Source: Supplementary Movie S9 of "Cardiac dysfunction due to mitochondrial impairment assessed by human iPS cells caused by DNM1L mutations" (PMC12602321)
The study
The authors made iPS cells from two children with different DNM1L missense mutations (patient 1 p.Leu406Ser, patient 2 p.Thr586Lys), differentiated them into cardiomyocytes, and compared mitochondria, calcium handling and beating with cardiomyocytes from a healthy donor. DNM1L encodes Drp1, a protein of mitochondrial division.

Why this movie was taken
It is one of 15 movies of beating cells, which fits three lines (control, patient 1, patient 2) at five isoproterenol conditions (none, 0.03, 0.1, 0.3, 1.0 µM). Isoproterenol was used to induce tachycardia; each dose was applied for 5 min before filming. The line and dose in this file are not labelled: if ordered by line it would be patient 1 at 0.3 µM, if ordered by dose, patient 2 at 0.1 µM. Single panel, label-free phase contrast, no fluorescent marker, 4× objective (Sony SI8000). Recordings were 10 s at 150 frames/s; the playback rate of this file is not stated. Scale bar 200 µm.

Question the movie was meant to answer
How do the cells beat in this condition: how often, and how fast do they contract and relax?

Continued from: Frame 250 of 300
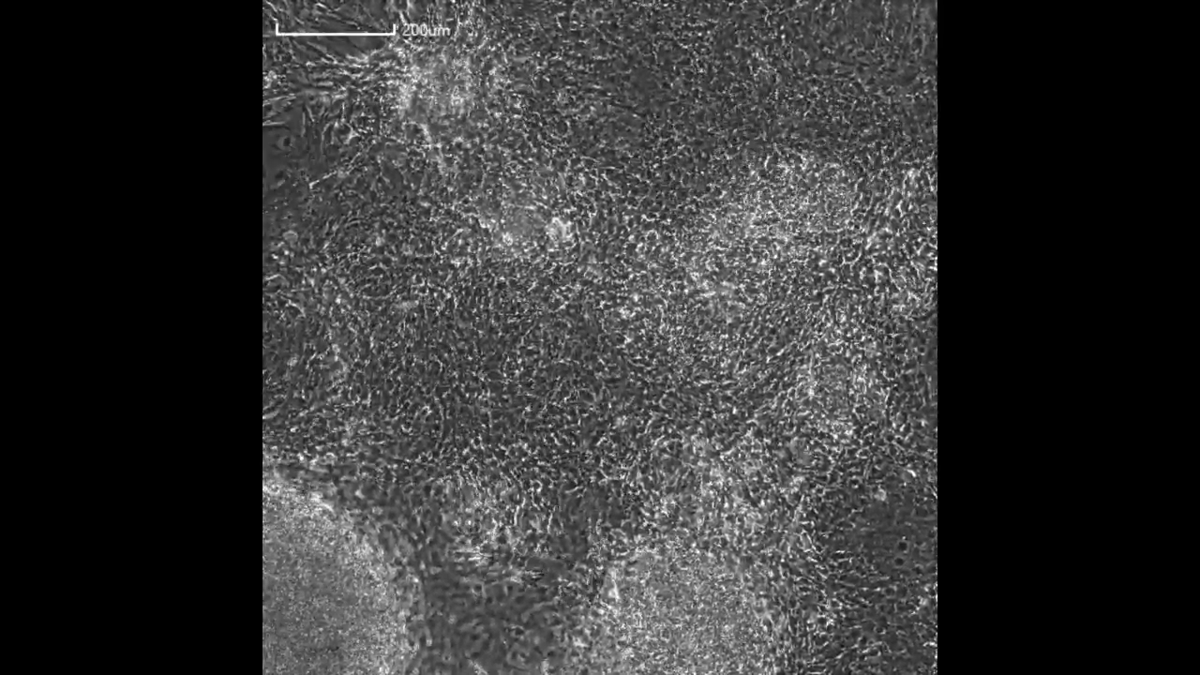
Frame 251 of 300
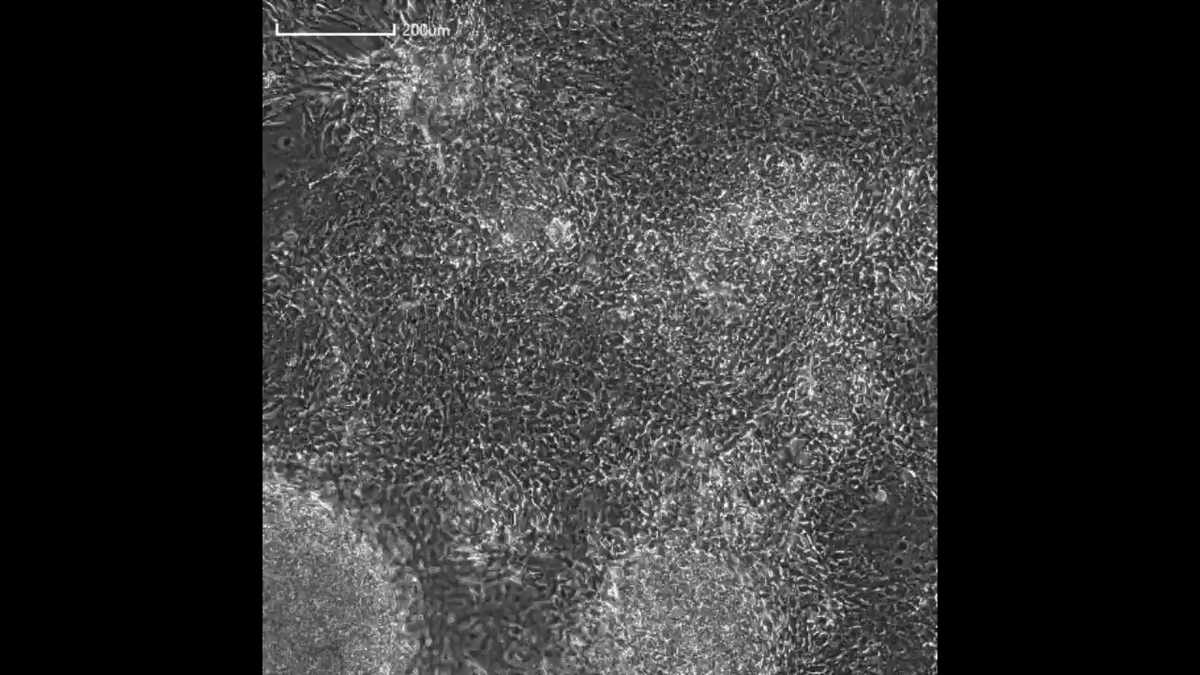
The tissue is contracting. Frame 251 is the second frame of the stroke that began at 250, and in this one frame the cells go from about 1.6 to 2.1 µm of mean displacement, near their peak. The bright edge cell of the central mound slides about 2 µm further along the rim and loses most of its initial inward flick. Cell outlines also sharpen at once across the whole field, including places that hardly move, because the video is refreshed here; that sharpening is not biological, but the displacement underneath it is.

The stroke arrives 21 frames after the one that began at 229, so the pacemaker is on time. A large part of the shortening is done within two frames, so calcium release and cross-bridge attachment must already have spread through the sheet. At 33 ms per frame, the speed of that rise is close to the limit of what this film can resolve.

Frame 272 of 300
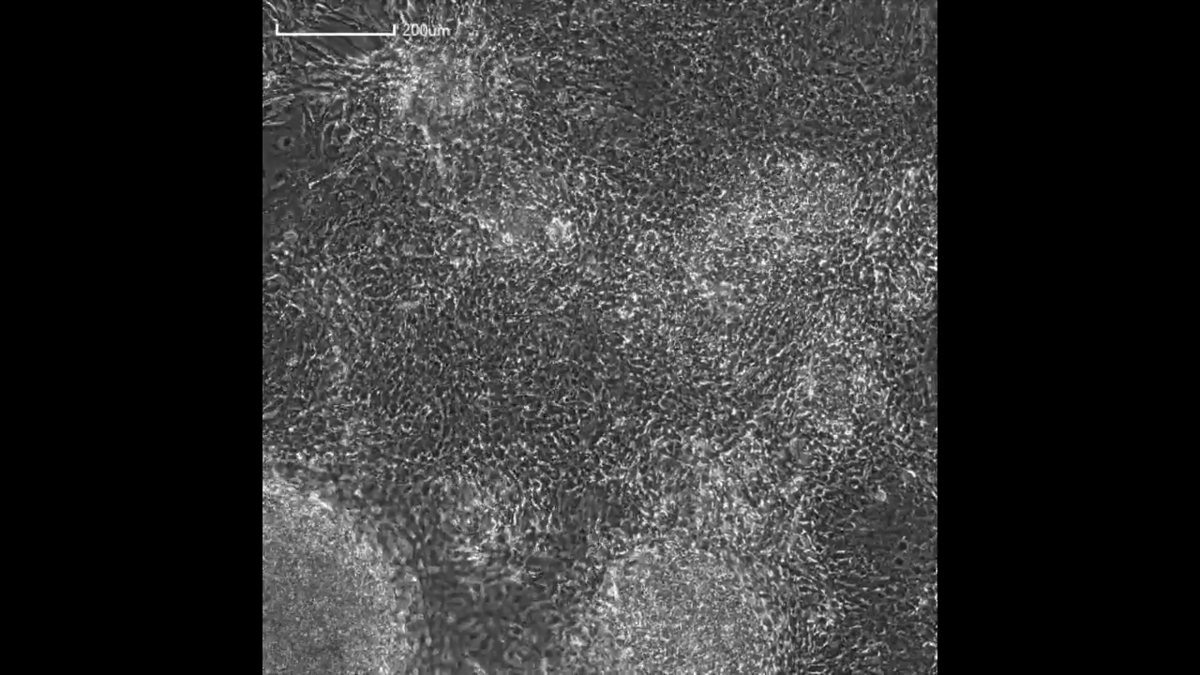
The tissue completes the beat begun at frame 250 and launches the next one at 271. Cells reach full displacement by about 253, begin to recoil after 255, pass halfway at about 258 and are nearly at rest by 262–263. They then stay still until 270, fitting calcium clearance by SERCA and the sodium-calcium exchanger while pacemaking cells drift back toward threshold.

The new stroke comes 21 frames after the last, so the pacemaker is keeping its interval. Frames 251 and 272 are both the second frame of a stroke, and the central mound's bright edge cell lies in nearly the same place in each. In between it has moved outward, slid back and rested, so its lack of net shift reflects equal phase and not absence of movement.

About 85 beats per minute could still arise without drug in some lines, so this rate alone does not prove an isoproterenol response.

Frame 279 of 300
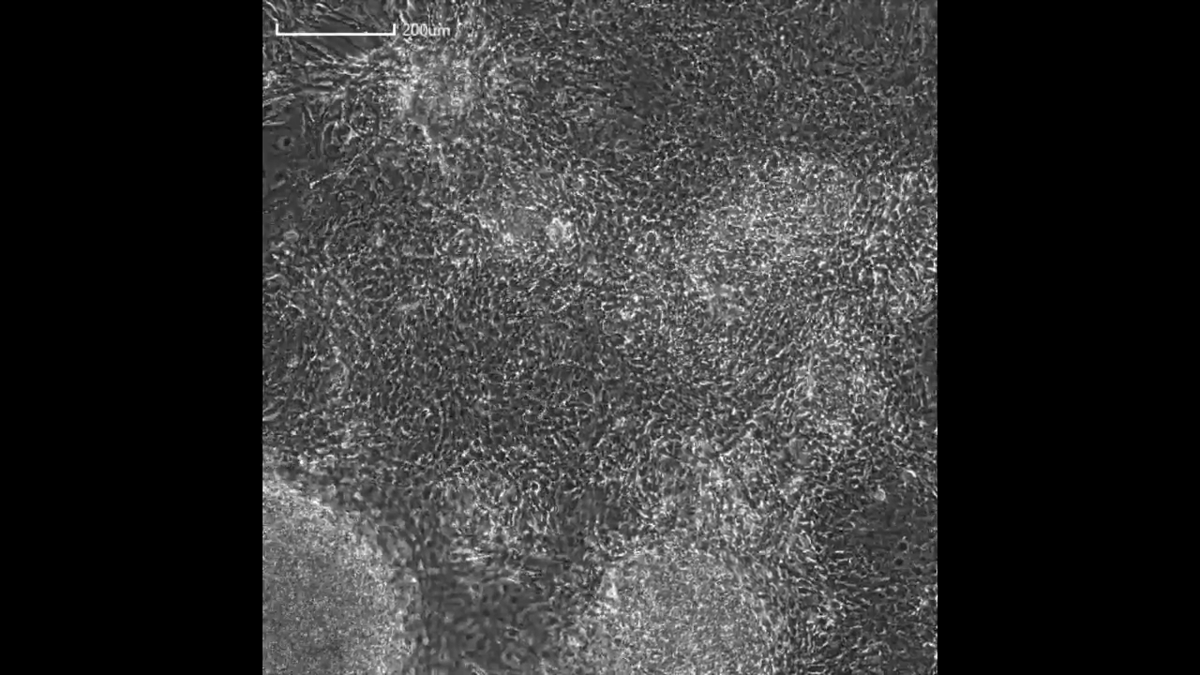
The tissue reaches the peak of the beat at about frame 274 and is relaxing by 276. Mean displacement then falls steadily, to about 1.8 µm at 277 and 1.3 µm at 279, just over half of the peak, as SERCA and the sodium-calcium exchanger lower calcium and cross-bridges detach. The central mound's bright edge cell is carried outward by about 2.5 µm to frame 275, then starts back.

Regions do not move in step. The sheet farthest from the mounds starts each stroke roughly half a frame, or 15 ms, before the central sheet and the tissue near the mounds, and it also recoils first. Some central parts shorten while neighbouring parts are stretched. In other iPS cell-derived sheets, action potentials travel at about 10 cm/s (PMC7844414) to over 40 cm/s (PMC9239678), so crossing this 1.1 mm field would take about 3–11 ms. Conduction may explain part of the lag; slow pulling through elastic tissue could explain the rest.

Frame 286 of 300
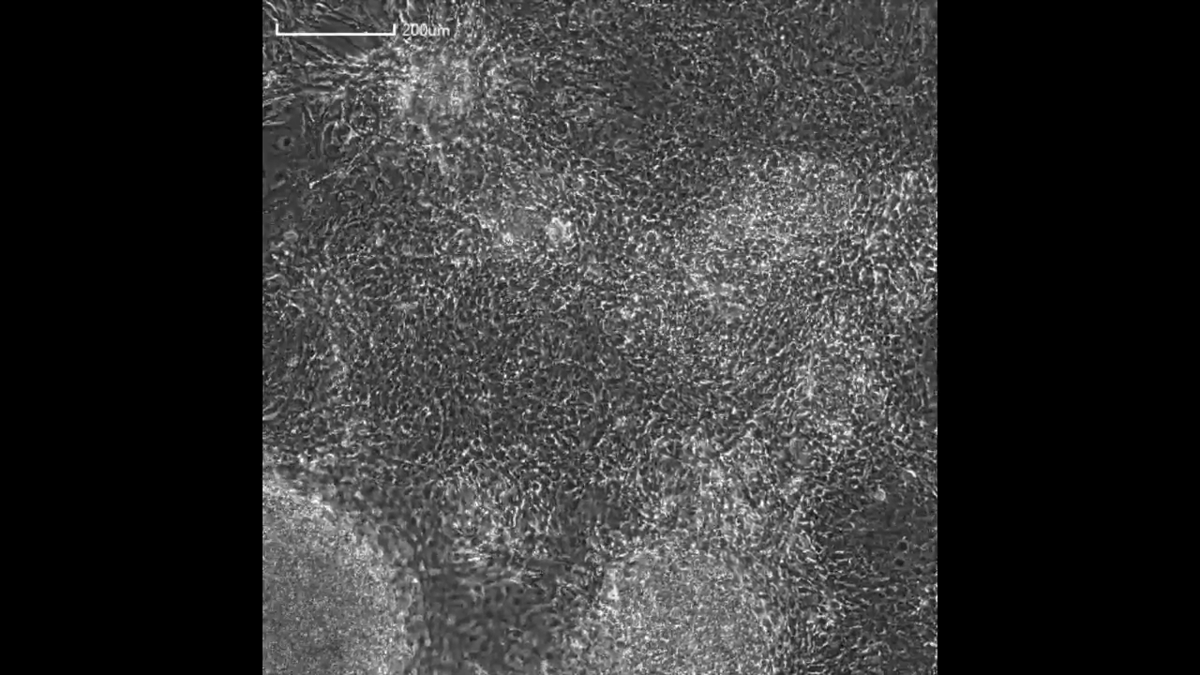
The tissue finishes recoiling and returns to diastole. Mean displacement falls from about 1.3 µm at frame 279 to 0.6 at 281 and 0.3 at 283, and cells are essentially at rest by 285. The central mound's bright edge cell slides back inward by about 2 µm and down the rim by about 2 µm, and the other mound's rim and the thin curved cell above the gap settle too. The change at 279 therefore belonged to recoil, and its slowing tail fits the last cross-bridges detaching and stretched tissue relaxing.

Outlines soften slightly at 286, but nothing is pulled along and the next stroke is not due until about frame 292, so compression is the likelier cause. No extra twitch is visible in this rest. β-stimulated cardiomyocytes overloaded with calcium can release it spontaneously and contract early, but small events could be missed here.

iPS cell-derived cardiomyocytes generally have little stabilising Kir2.1 potassium current, so pacemaker current and sodium-calcium exchange are probably already depolarising them toward the next beat.

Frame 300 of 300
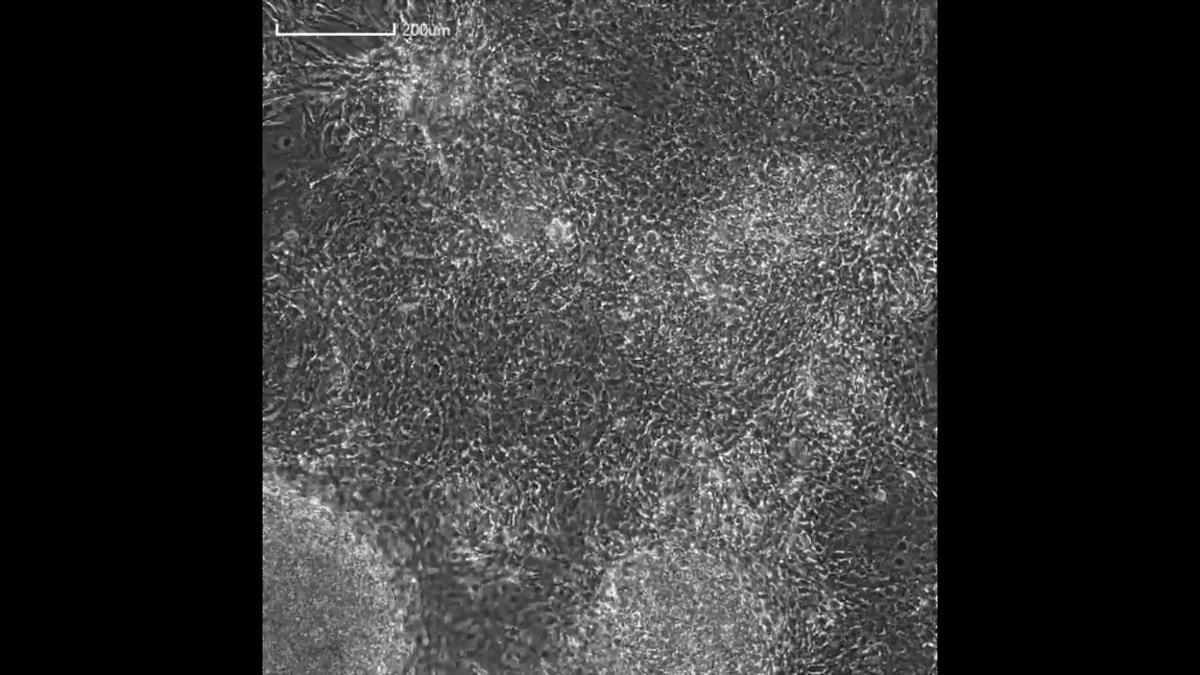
The tissue rests to frame 291, then fires its last filmed beat at 292, 21 frames after the previous one. Displacement is near full two frames later, and by frame 300 the sheet is again recoiling, with cells about 1.4 µm from rest. The central mound's edge cell repeats its path, flicking inward by about 1.5 µm at 292 and ending about 2.5 µm outward of its resting place, with calcium-activated myosin in the neighbouring tissue the likely pull.

Fifteen strokes have begun in the film, counting the one under way in the first frame, and the regular ones recur at about 85 per minute if it spans 10 s. Across regular beats the rise takes about two frames and recoil about ten, so contraction is clearly faster than relaxation.

The same field filmed at no drug beats at about 29 per minute on the same time base, at 0.03 µM about 35 and at 0.1 µM about 82. Rate has therefore probably risen threefold with isoproterenol and nearly saturated by 0.1 µM. Whether the Drp1 mutation changes this still needs the matched control doses.

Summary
The sheet works as a coupled cardiac tissue. Pacemaking cells probably depolarise spontaneously, gap junctions spread excitation, and calcium drives myosin before SERCA and sodium-calcium exchange restore rest. The same culture field appears in Supplementary Movies S6–S8, so the files run by line and this is almost certainly patient 1 at 0.3 µM isoproterenol.

A stroke is under way at frame 1, and the next begins at about frame 22. An early one follows at about 36, then a longer rest until 60. From there strokes recur every 21–22 frames, at about 81, 103, 124 and so on to 292.

In each regular beat the cells are near full displacement within two frames, stay there for about three, recoil halfway by about frame 8 and are nearly at rest by frame 13. Mean displacement is about 2.4 µm, the same in every regular beat, with no strong-weak alternation.

The central mound's edge cell first flicks inward by about 1.4 µm, then is drawn 2–3 µm outward and about 4 µm along the rim before returning. Inward is therefore the first moment of contraction, outward its later part, and rest lies between.

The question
The movie answers this within the limits of its frame rate. Eleven intervals between frames 60 and 292 average 21.1 frames, about 85 beats per minute if the file spans 10 s. The first 60 frames are irregular (about 21, 14 and 24 frames).

Contraction is faster than relaxation. Displacement rises from 10% to 90% in about two frames (0.07 s) and takes about ten frames (0.33 s) to fall from its peak to 10%. Peak mean cell speed is about 44 µm/s in contraction and 23 µm/s in recoil. At 33 ms per frame the contraction figure is a lower limit.

Against earlier films of the same field, the drug effect is large. Rate is about 29 beats per minute without drug, 35 at 0.03 µM, 82 at 0.1 µM and 85 here. Half recoil comes about 0.28 s after onset, against 0.37 s without drug, while mean displacement stays at 2.3–2.4 µm. Faster pacemaking and calcium clearance through cAMP and PKA probably explain this, though rate alone also shortens beats. In another study of iPS cell-derived cardiac sheets, 1 µM isoproterenol raised rate from about 20 to 68 per minute without changing contraction amplitude (PMC11666346).

Movie S1, by the same order the undrugged control, moves more (3.4 µm) and reaches half recoil sooner (0.21 s), even though it beats at only 49 per minute. This agrees with the supplement's statement of lower contractile and diastolic function in patient cells, but it is one field of each line, and control at 0.3 µM was not compared. Nothing here shows that Drp1 or energy supply is the cause.

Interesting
1. A beat at about frame 36 comes early and precedes a longer interval. It has full displacement and nearly the usual pattern, so an early discharge from the usual region is possible, as is a calcium-driven ectopic beat. I am moderately sure of the timing but unsure of the cause, since lost frames could mimic it. The stroke before it, at frame 22, is not weak: compression froze most of the field, but refreshed parts move about 95% as far as usual. Check the 150 frames/s recording, then image voltage and calcium across doses.

2. Isoproterenol speeds this sheet's relaxation but leaves it slower than the undrugged control. Limited SERCA activity, as from low local ATP, could leave such a gap; different cell density, stiffness or fibre order could too. Confidence is low from one field. Calcium transients at a paced, matched rate, with ATP sensors and rescue by wild-type DNM1L, would test it.

3. The sheet strains unevenly. A patch in the sheet above the mounds shrinks by about 7% in area while another is stretched by about 6%, and the shrinking patch is stretched past its rest size as it relaxes. Early-relaxing cells are probably pulled by neighbours still contracting, or passive non-muscle cells are being stretched. The sheet farthest from the mounds also leads by about 15 ms, here and at 0.1 µM. I am fairly sure of the pattern and unsure of the cause. Voltage mapping with staining for troponin and fibroblast markers would separate late activation from passive stretch.

